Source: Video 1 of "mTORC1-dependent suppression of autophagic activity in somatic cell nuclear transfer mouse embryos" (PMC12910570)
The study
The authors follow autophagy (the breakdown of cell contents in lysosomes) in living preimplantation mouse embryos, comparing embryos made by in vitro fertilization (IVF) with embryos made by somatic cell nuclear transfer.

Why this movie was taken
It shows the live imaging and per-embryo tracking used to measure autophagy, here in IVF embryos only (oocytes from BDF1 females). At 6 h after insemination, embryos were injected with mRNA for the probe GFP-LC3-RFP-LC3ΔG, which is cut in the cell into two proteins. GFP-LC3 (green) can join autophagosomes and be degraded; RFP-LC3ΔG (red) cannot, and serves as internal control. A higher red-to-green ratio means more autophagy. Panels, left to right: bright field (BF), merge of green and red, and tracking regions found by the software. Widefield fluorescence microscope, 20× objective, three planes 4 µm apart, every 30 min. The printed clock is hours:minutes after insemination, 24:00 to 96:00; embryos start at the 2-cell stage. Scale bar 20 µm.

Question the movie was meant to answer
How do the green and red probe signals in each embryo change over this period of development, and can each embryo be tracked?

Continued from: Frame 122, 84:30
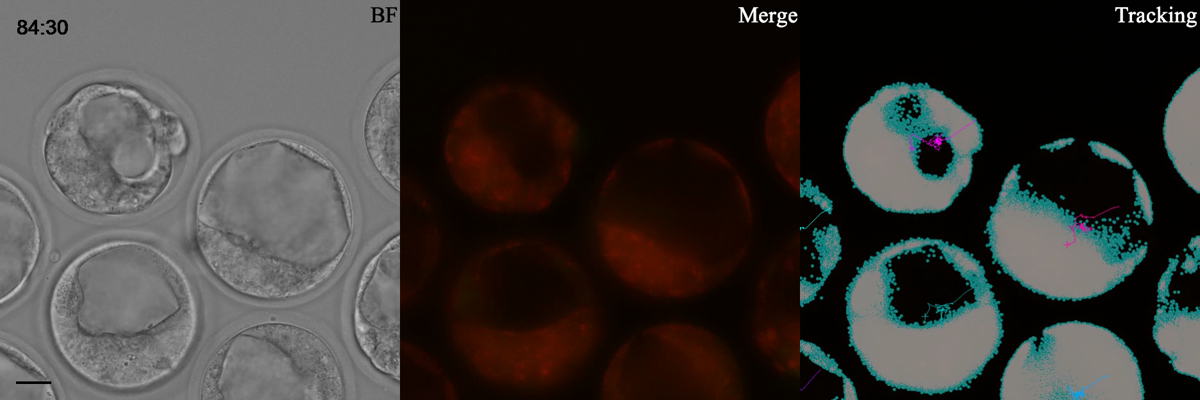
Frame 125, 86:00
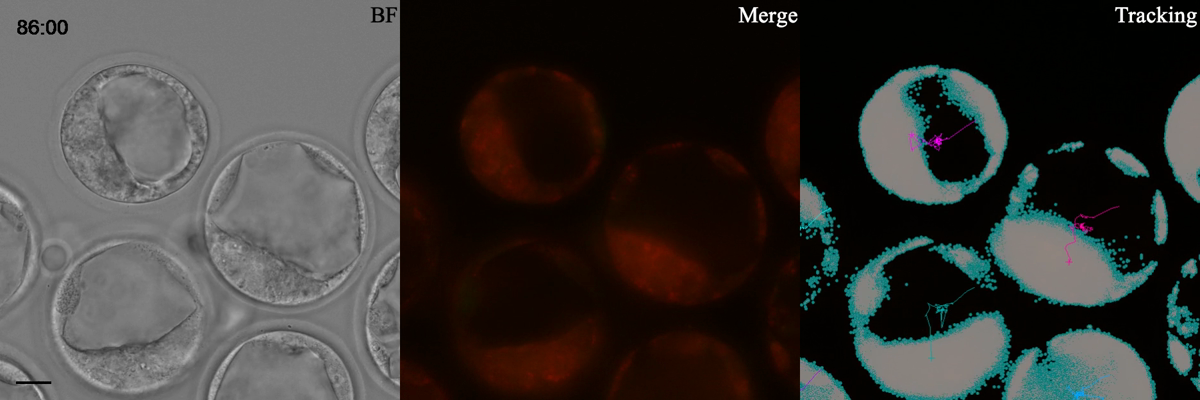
The uppermost blastocyst recovers from its collapse. By 85:00 the band of cells between its two fluid pockets is no longer visible and they look like one cavity, which then widens as the embryo rounds up against its zona by 86:00. The trophectoderm has probably resealed while ion pumping continued, with rising pressure helping to part the contacts between the pockets. The side bulges shrink by 85:00 and flatten into the outline by 85:30, but a GFP-rich, RFP-poor patch remains outside the wall there, so the separate body is again squeezed against the zona.

The right-hand and lower-left cavities keep enlarging. Their thin walls are scalloped, with lens-shaped thickenings retaining RFP-LC3ΔG, probably trophectoderm cell bodies. One granular thickening at the side of the lower-left embryo is instead RFP-poor and fits its flattened polar body or fragment. A rounded, clear vesicle enlarges outside the zonae near the left-edge and lower-left embryos by 85:00. It might be a trophectoderm bleb escaping through an injection hole, or simply debris.

RFP-LC3ΔG still dominates, without a clear shift. Tracks hold, although regions fragment along the thin walls.

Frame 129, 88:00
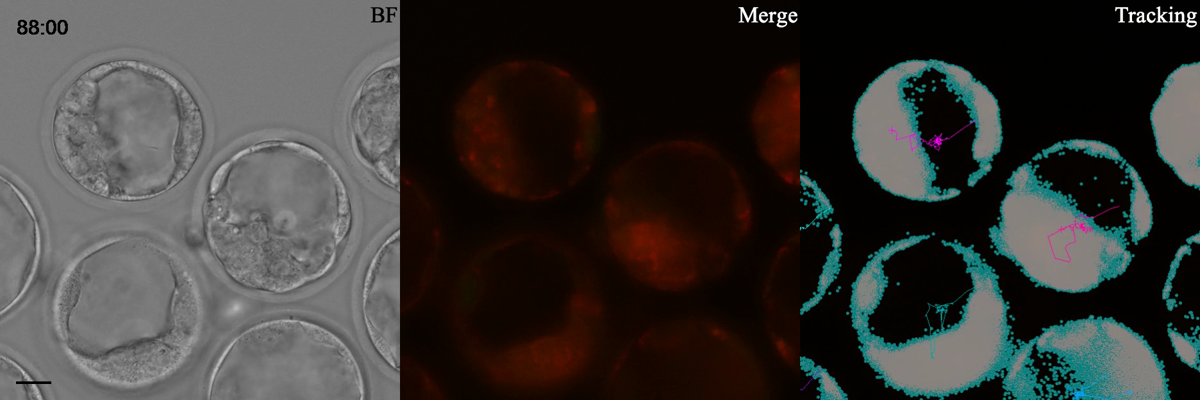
The right-hand blastocyst, the steadiest expander so far, now collapses. Its wall thickens and its outline tightens slightly by 87:00. By 87:30 it has lost much of its cavity and become lobed, and by 88:00 it is rounder and the cavity is reopening. Slow filling followed by abrupt loss and quick recovery again fits a tension-driven trophectoderm leak that reseals while ion pumping continues. Such cycles are common in cultured mouse blastocysts.

The uppermost embryo's recovery was brief: it shrinks and wrinkles at 86:30, then refills to a wide cavity by 88:00. The lower-left embryo's wall thickens at 88:00, perhaps the start of another contraction, while the bottom-edge embryo expands. The clear vesicle outside the zonae is gone by 88:00, leaving bleb or debris undecided.

RFP-LC3ΔG still dominates, and bright specks stand out in the uppermost embryo's cell mass, again possibly aggregates or lysosomal RFP. The right-hand centroid jumps back because collapse thickens the wall into its tracked region.

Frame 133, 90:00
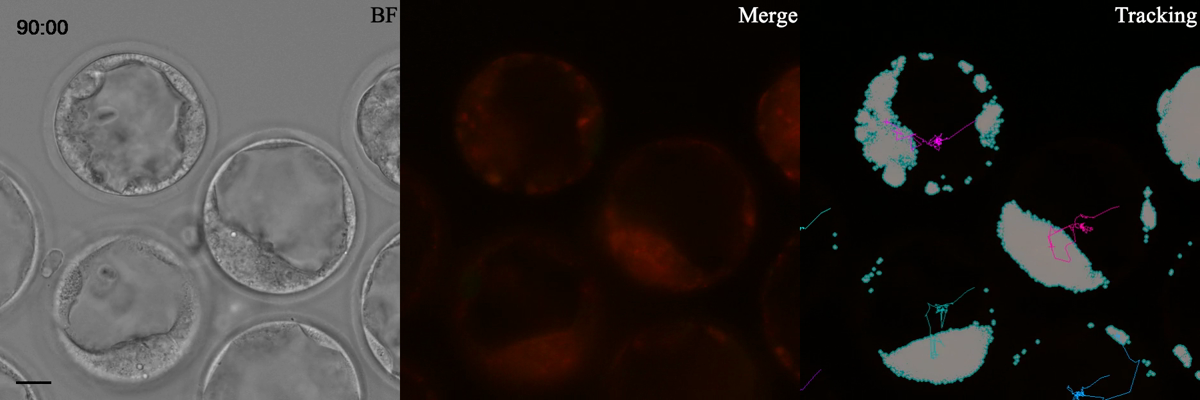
The right-hand blastocyst recovers fully from its collapse. Its cavity widens at every step, and by 90:00 a single round space presses its cells into a smooth crescent, presumably inner cell mass with its overlying trophectoderm. Refilling within about two hours implies that the trophectoderm resealed while ion pumping continued. The uppermost embryo dips slightly at 88:30, then expands until thin wall joins lens-shaped cell bodies. The lower-left embryo's wall thins again, so the thickening at 88:00 did not lead to a collapse. A clear vesicle reappears outside its zona at 89:30 and is smaller and divided by 90:00, possibly a short-lived bleb, though drifting debris is still possible.

RFP-LC3ΔG still dominates, now mainly in the thick cell masses. Between 89:00 and 89:30 the tracked regions shrink in almost every embryo at once, although none collapses and the thick cells are no dimmer; this looks like a change in the detection cut-off rather than a change in the trophectoderm. Brightness then drops by about a fifth across the field at 90:00, also shared and so probably not biological. The measured ratio therefore increasingly represents the thick cell mass, and the bottom-edge centroid jumps onto a fragment.

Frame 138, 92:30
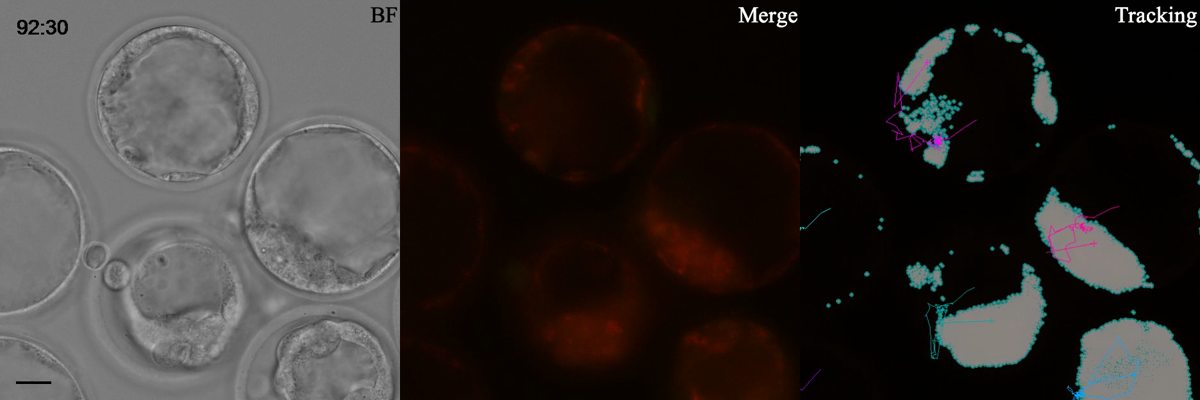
The lower-left and bottom-edge blastocysts both collapse between 91:30 and 92:00, while the uppermost and right-hand embryos stay expanded with thin walls. In the lower-left embryo, a probe-containing body bulges into the cavity from the wall at 91:00, becoming a pointed fold by 91:30. The body could be a rounded, perhaps dividing, trophectoderm cell that weakened the seal, or wall already buckling as fluid escaped. The embryo then pulls far from its zona with lobed cells, which smooth by 92:30 while the cavity persists. The bottom-edge cavity is also clearer by then, probably early resealing.

As the lower-left embryo shrinks, its granular RFP-poor body is left behind against the inner face of the zona and rounds up, so it is the flattened polar body or fragment seen along this wall, not a new bleb. A smaller clear vesicle outside the zona was already larger by 91:00, before the collapse, and keeps its place as the whole field shifts at 92:30; this favours something attached over drifting debris.

RFP-LC3ΔG still dominates. Collapse restores the bottom-edge embryo's broad tracked region, so its jump in area reflects geometry, not autophagy; the shared centroid jump at 92:30 is passive movement.

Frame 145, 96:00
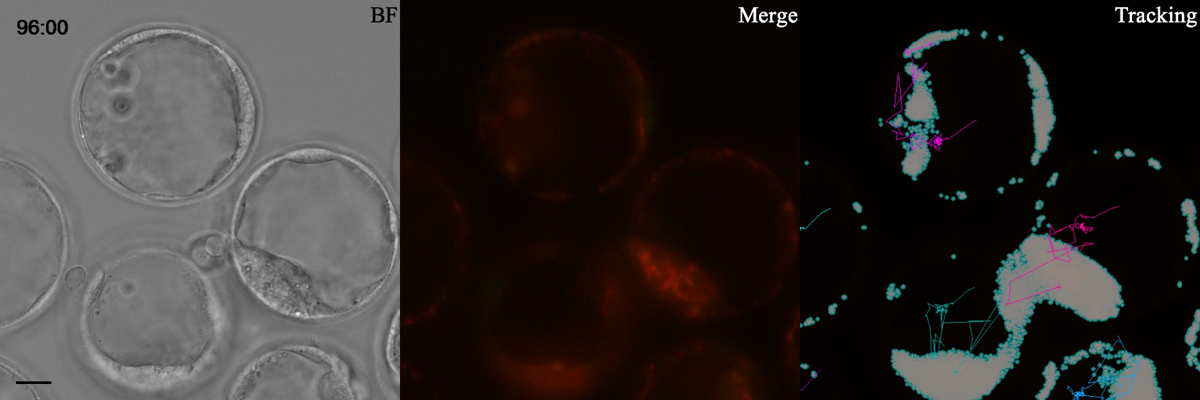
The lower-left blastocyst refills after its largest collapse. Its cavity widens from 93:00, and by 96:00 a thin wall has rounded up opposite a crescent of cells, so the trophectoderm has probably resealed again with ion pumping intact. The bottom-edge embryo's cavity also reopens. The uppermost and right-hand embryos stay expanded, and none visibly hatches.

As the lower-left embryo refills, its RFP-poor granular body is flattened once more between wall and zona, as after the earlier collapses. New rounded vesicles appear outside the zonae between this embryo and the right-hand one from about 95:00; they could be blebs from either, or debris. In the uppermost embryo, rounded bodies appear against the cavity wall by 95:30, possibly trophectoderm blebs or shed, dying cells.

RFP-LC3ΔG still dominates the dim remaining signal, so the final balance mostly records GFP-LC3 loss accumulated since the early stages. From 94:30 the lower-left and right-hand tracked regions fuse and both centroids are drawn toward the junction, partly returning by 96:00. For these two, per-embryo ratios may now be mixed.

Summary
ATG4 cuts the probe into equal GFP-LC3, which autophagy can destroy, and RFP-LC3ΔG, which it cannot, so loss of GFP relative to RFP reports accumulated breakdown. At 24:00 the 2-cell embryos are rich in GFP-LC3, and the balance moves only slightly before second cleavage (about 35:30–40:00). From about 39:30, in the new 4-cell embryos, it swings strongly toward RFP-LC3ΔG. By 57:00 GFP-LC3 is down to about a fifth to a quarter of its 34:00 level as displayed, while RFP-LC3ΔG keeps about nine tenths. GFP-LC3 specks, possibly autophagosomes, accompany the fall at 39:30–44:00, later in the lower-left embryo. This timing fits reports that autophagy is briefly suppressed until the 2-cell stage (PMC11864692) and high from the 4- to 8-cell stage (PMC11913445). The balance then creeps on slowly, and RFP-LC3ΔG itself dims clearly only as embryos cavitate.

Meanwhile the embryos cleave again and begin compacting (49:30–57:00), then cavitate (about 75:00–79:30). In mouse, trophectoderm pumps ions inward, water follows and tight junctions hold it. From 78:00 several blastocysts collapse abruptly and refill over hours, probably through leaks that reseal. By 96:00 the embryos are blastocysts with fluid-filled cavities, and none visibly hatches.

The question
GFP-LC3 falls and RFP-LC3ΔG stays nearly level in every complete embryo, most steeply at about 41:00–44:00 in the uppermost and right-hand embryos and 45:00–48:00 in the lower-left one, which lags by about three hours at the start and still holds slightly more GFP-LC3 at 66:00. Tracking keeps each identity through cleavage, compaction and early cavitation. From about 79:30 the regions omit cavities, from 89:30 they abruptly lose the thin trophectoderm, and from 94:30 two embryos fuse. The movie therefore answers the question well for direction and timing, and tracking is reliable until expansion, but no ratio is plotted. Bleaching is an unlikely main cause: neighbouring cells and embryos shift at different times under the same light, and in the paper's second movie two embryos beside the developing cloned embryo stay GFP-LC3-rich for days. mRNA decay and RFP maturation remain uncontrolled, and GFP-LC3 is so faint after about 60:00 that later autophagy rates cannot be read by eye.

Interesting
1. In the uppermost embryo, the second blastomere divides about one and a half hours after the first, and its daughters lose GFP-LC3 about that much later. Autophagy may rise cell by cell after mitosis. The delay is longer, about three to four hours, in the right-hand and lower-left embryos, so division alone does not set it. Sure of the stagger, less of its cause. Test: confocal imaging with a nuclear marker, plus lysosomal inhibition, ATG5 loss or delayed division.

2. The lower-left embryo loses GFP-LC3 and completes third cleavage late, yet compacts furthest by 57:00 and cavitates first of the three complete embryos. Probe balance and morphogenesis may be partly independent. Low confidence from one embryo, since mRNA dose or persistence could explain the lag. Test: correlate ratios, injected dose and developmental timing across many embryos.

3. Blastocysts collapse and refill repeatedly, and before one collapse a probe-containing wall cell or fold bulges inward (91:00). A dividing trophectoderm cell might loosen the seal. The round bodies that stand out at other collapses are RFP-poor and probably polar bodies or fragments, so they are not evidence for this. Sure of the cycles, unsure of the trigger; zona holes from injection or phototoxicity might contribute. Test: label junctions and chromosomes, add fluorescent dextran, and compare uninjected and less-illuminated embryos.

